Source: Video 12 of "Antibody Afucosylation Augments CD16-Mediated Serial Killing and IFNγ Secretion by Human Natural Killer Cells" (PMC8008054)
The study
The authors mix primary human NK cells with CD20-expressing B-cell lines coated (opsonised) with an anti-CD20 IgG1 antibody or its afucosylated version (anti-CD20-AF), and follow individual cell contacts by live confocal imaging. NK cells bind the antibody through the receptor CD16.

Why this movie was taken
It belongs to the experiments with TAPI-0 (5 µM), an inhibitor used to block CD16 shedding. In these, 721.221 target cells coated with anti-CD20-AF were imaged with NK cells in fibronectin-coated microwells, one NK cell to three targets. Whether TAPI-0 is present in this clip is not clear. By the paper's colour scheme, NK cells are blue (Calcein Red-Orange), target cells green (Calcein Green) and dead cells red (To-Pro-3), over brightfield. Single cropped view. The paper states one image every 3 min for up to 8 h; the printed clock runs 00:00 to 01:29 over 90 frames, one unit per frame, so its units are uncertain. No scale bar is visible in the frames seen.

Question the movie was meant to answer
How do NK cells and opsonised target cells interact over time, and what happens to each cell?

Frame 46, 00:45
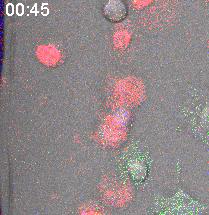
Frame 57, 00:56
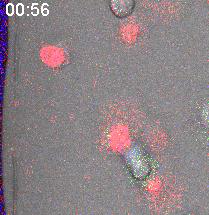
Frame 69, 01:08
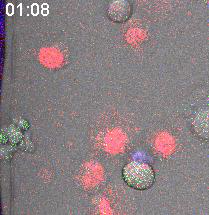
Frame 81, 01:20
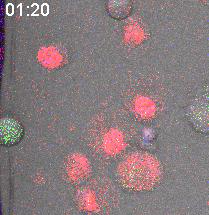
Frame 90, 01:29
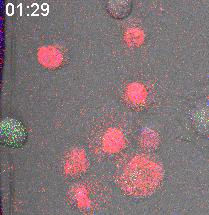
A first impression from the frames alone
The early leak of the last target may be debris overlap or a partly reversible breach, so its killing may be slower than read. Seen: To-Pro-3 overlies the target at about frames 61-64, just when the dye-positive remnants of the earlier pair pass next to or beneath it. By frames 69-74 the remnants are elsewhere and the target looks relatively richer in calcein, with less obvious dye, then swells and fills with dye from frame 77. To-Pro-3 bound to nucleic acid would not normally disappear quickly. Inference: either the first dye was overlapping debris and true breach came about 20 frames after contact, or a small breach was resealed while the cell swelled and diluted the signal. The first reading would reopen the possibility that late killing slows; the second would be an example of target membrane repair under sustained attack.

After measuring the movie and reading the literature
Last target stains faintly, then floods later
The last cell attacked takes up a little death dye soon after contact, dims partly but never clears, and floods with dye about 16 frames later; drifting debris alone cannot explain the early dye, and this one flattened colour movie cannot tell whether any wound closed in between.

What cannot be tested comes first. The file is a compressed colour composite, so whether a wound closed, and which pore admitted the dye, are unknown. The dip is one cell in one movie.

The NK cell reaches its last target at about frames 56-57 while dye-filled remnants drift past. The target then rounds up and turns partly red: -4 before, 9 at frame 60, 26 at frame 61. Debris contributes, since halo and core covary. But at frames 65-66 the lower halo has nearly emptied and the target still reads 29 and 25. Debris alone therefore does not explain the early dye.

The signal then dips. The colour difference averages 15 at frames 67-72 against 26 before, without returning to the pre-contact level, and flooding follows from 77. How much dye is lost is less clear than the ratio suggests. Raw red over baseline falls 21%, area-weighted red 13%, area-weighted colour difference 32%. The centre keeps much of its red apart from drops at 69 and 72, while the rim loses it. I favour departing halo, swelling and colour mixing, but dilution does not cover all of the fall and focus cannot be separated.

Comparison cells show what is ordinary. Faint or graded dye precedes flooding in 5 of 7 comparison targets: both earlier targets of this movie and one each in Videos 2, 3 and 5. Untouched round cells followed in Videos 2, 3 and 5 stay near or below zero, although one other round cell in Video 5 reddens slowly without NK contact that I noticed. The middle target of Video 2 goes to red in about three frames, with no faint stage. Video 10, which I first counted, fails: its bystander is as red as its target until the burst. No dip appears in the five, but most faint stages are too short, and Video 5's too dim, to test for one.

Timing depends on what is called death: about 4 frames after contact by first dye, about 20 by flooding. First dye to flooding takes about 16 frames here and about 5-7 in the two earlier targets. Three cells cannot establish late slowing.

Figures 2-5 and the text give one kill time and no two-level reading. The nearest opened paper, PMC8289853, already warns that To-Pro-3 may enter early apoptotic cells through pannexin. Reversible perforin damage is also in print. What remains is a scoring caution for a few NK-attacked cells; repair stays possible but unshown.

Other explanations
1. Debris overlap as the only source of early dye, true breach at about 77: about 7%. For: halo 36 at frame 62, rho 0.63. Against: frames 65-66; abrupt rise over the target outline with rounding at 60-61.
2. Partial breach that stopped admitting dye or resealed, then a second breach: about 12%. For: ratio and raw red both fall, then rise sharply; such repair is in print. Against: resealing should hold nucleic-acid-bound dye, not remove it (established knowledge, not tested here). Absence of a dip in the comparison cells is weak evidence because most faint stages are short.
3. Rounding, lens or focus effect without early dye: about 6%. For: undyed round cell reads 8±4. Against: 26 is well above it; bright round target at frame 59 reads -2; untouched round cells in the main movie and Video 5 stay near or below 4.
Focus movement of a truly dyed cell could produce the dip and was not separable.

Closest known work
PMC8289853 (passages opened), nearest: says TO-PRO-3 can enter early apoptotic cells by pannexin mechanisms, and cautions against reading such dyes as membrane rupture. Same dye and caveat; Fas-driven death of fibrosarcoma cells, no NK cells.
PMC7806264 (one passage opened): caspase-cleaved Panx1 and To-Pro-3 uptake in apoptosis; channel study.
PMC8410835 (passages opened): reversible sublethal perforin damage by CTL, pores median 30 s, recovery; calls B lymphoma killing binary. Different effector, reporters and timescale.
PMC3171411 (abstract opening only); PMC9288431 (search listing only): perforin pores and ESCRT repair.
PMC8008054: source.
Left as new: only the per-cell faint-then-flooded course in some NK-attacked, antibody-coated targets; I did not find it stated in the passages read.

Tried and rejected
Withdrawn: Video 10 as a repeat (bystander equally red); 'raw red falls only 12%' (it is 21% over baseline); swelling dilution as a full explanation (area-weighted R-B still falls 32%). Pixel-class counts agree with the dip (red-only pixels 3-11%, then 0-1%, then 4-8%) but depend on thresholds. Loose mask took in ring and debris. Circle fit varies frame to frame and fails after about 75. Three-dye unmixing was dropped because red and green references are nearly opposite in colour difference. Another round cell in Video 5 rises from about 0 to 13 with no NK contact noticed, so faint dye is not specific to contact. Video 2 and 3 positions were read from sheets and interpolated; frames 29-32 of Video 3 are mistracked or mixed.

